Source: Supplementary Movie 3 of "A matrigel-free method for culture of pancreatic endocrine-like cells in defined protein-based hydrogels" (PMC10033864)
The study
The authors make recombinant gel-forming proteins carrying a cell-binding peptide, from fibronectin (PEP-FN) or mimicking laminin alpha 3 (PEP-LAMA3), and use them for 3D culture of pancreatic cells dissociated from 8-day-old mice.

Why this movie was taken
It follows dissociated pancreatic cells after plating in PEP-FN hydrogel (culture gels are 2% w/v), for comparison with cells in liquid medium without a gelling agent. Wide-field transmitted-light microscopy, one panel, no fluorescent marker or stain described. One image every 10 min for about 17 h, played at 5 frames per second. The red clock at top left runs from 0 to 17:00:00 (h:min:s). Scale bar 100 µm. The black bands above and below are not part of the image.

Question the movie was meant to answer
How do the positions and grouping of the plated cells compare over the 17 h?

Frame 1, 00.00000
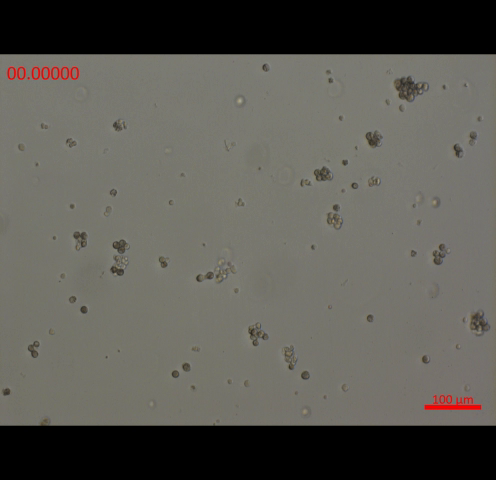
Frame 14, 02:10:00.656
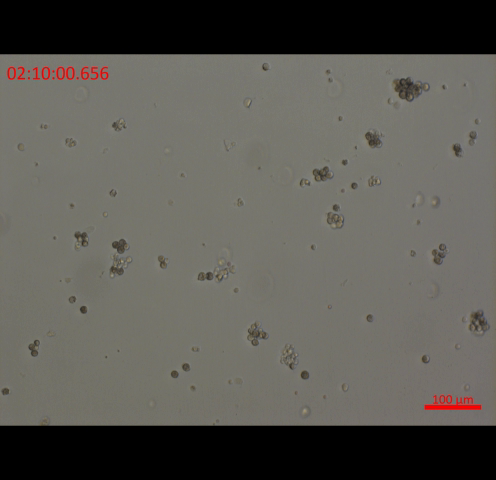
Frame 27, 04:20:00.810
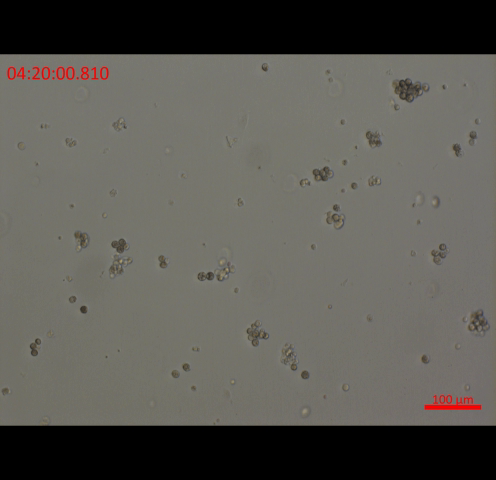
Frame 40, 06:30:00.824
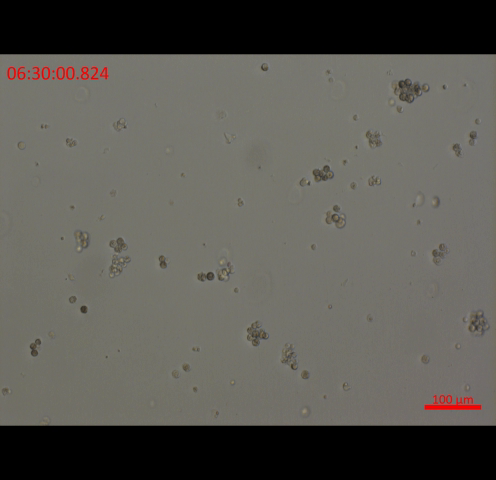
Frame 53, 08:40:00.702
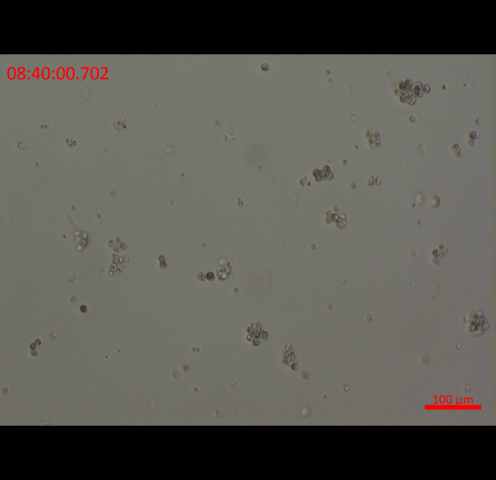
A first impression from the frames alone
Future migrants come into focus before they spread, suggesting that they land on an adhesive plane. Seen: the isolated blurred cell sharpens after about 01:40, extends a process at 02:20 and is flat by 02:40. The pale pair below the largest cluster is also blurred at first, sharpens over the first hours, and yields a flat migrant at about 07:00-08:10. Later migrants are thin, lie in nearly the same focal plane as the clusters, and pass beneath some of them. Inference: spreading may require arrival at a floor or gel interface, so this crawling could be two-dimensional and need not show adhesion to the peptide within the gel. This matters because it separates the immobility of the clusters from the motility of the few.

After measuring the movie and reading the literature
Crawling cells share one plane; landing rarely seen
In a soft protein gel, only one of five crawling cells that were followed clearly sharpened from a blur before flattening; two were in focus from the start, so coming into focus does not predict crawling, although crawling along the dish floor or a gel interface remains the likeliest, untested, explanation.

What could not be tested comes first. Depth was never measured: there is no z-stack, no marked floor and no passivated dish. The part that could be tested, that future migrants come into focus before they spread, holds cleanly for 1 of 5 followed migrants.

That one is real. The isolated cell in the upper middle starts as a bright, haloed disc. From about 01:20 it moves and its lens-like centre fades; a process appears at 02:20 and by 02:50 it is a thin sheet. Other blurred objects and sharp debris did not change with it, so the microscope did not refocus.

The second example was misdescribed. Both cells of the pair below the largest cluster are sharp at the start. One goes out of focus for hours, returns around 07:00, and a flat migrant departs. Re-attachment and rounding-then-respreading both fit.

Two migrants were in focus from frame 1 and one emerged from under a cluster. Of six blurred pale objects, only the first cell migrated. Another cell went from sharp to lens-like and stayed so. Brightness reports shape as well as depth. These cases defeat the predictor, not the floor: cells already in focus may have been on it.

A floor or interface remains my preferred reading, at about 65%. Migrants are thin, long and near the plane of debris. Sharp objects in frame 1 amount to about 145-300 cells, against about 171 predicted for the whole depth of an uncoated well. But the movie's vessel and density are unstated, and the liquid movie gives about twice the prediction, so this is suggestive only.

Three things cut against it. Rheology makes sinking through formed gel about 0.01 µm/h or less, and the protein was dissolved before the cells were added, so how cells reached a floor is unexplained. A fibre-like object near the crawler shifted about 6 px while debris 30 px away moved about 1 px: something there is soft or loose. And some other objects creep about 2 px in 17 h. Plastic and a gel-coated floor cannot be told apart, so peptide adhesion is untested.

The paper says the gels prevented movement and mentions neither crawlers nor depth in the passages read. The nearest known result is PMC3338483: fast spindle cells beside rounded ones near rigid support under soft gel. PMC11195982 shows active descent to glass.

Verdict: partly confirmed observation, undecided interpretation, ordinary kind. It is a caution that this movie may show a settled layer rather than embedded cells.

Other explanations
1. Shape change, not landing: a round cell is a bright lens that vanishes on flattening. For: A's lens fades while its process appears; H becomes a lens as it rounds; the pair cell toggles. Against: A moves and its halo tightens from f9, about an hour before the process. About 40% as the whole account of the focus change; compatible with a floor.
2. True 3D migration inside the gel at similar depth. For: a fibre-like object near A shifts about 6 px (f18 to f37) before A clearly overlaps it, so something soft or loose is pulled; rheology makes settling hard. Against: flat shapes, one plane, the count. About 20%.
3. Crawling on an RGD gel layer coating the floor rather than bare plastic: indistinguishable here, and included in the 65%. So whether the peptide is used is untested.
4. Stage focus drift as cause of A's change: rejected by controls.
5. Spreading requires landing: not testable, since cells in focus from the start may already be on the floor.

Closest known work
Nearest: PMC3338483 (opened, passages). Tumour cells in Matrigel on glass are spindle-shaped and fast near the glass, rounded and slow above 500 µm; cells below about 15 µm most likely touch the support; the lowest plane mixes spindle and round cells. Same: spindles among round cells in one low plane of a soft gel. Differs: tumour cells, z-stacks, Matrigel. What is left as new: only the material and cell source, plus one cell seen sharpening before it spreads.
PMC11195982 (opened, passages): cancer cells in Matrigel actively move down to glass, gravity not sufficient, agarose coating stops it; 14 days. Same idea of floor-seeking.
PMC10165398 (search listing only): rounding on partial loss of adhesion, relevant to H and the pair.
PMC6027966 (search listing only): single cells sense stiff support through gels under 10 µm.

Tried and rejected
Focus drift as cause of A's sharpening: rejected. Repeated or spliced frames: frame differences steady at 1.07-1.45 grey levels. Blur as a predictor of migration: fails both ways. Measurements against my own reading: Stokes estimate makes settling in the gel negligible; liquid-movie count is about twice the expected column; PEP-FN count at 9 µm exceeds the column (258-303 versus 171), which the single-layer argument cannot explain without a higher density; the fibre-like object shifts, and fibre G and the top cell creep about 2 px over 17 h, so objects are not rigidly fixed to a floor. Automatic tracks of late spindle A and of the pair merged with other objects and were not used; those sequences were read by eye. Template matching of one faint fibre failed (score about 0.3). One script failed and was corrected.

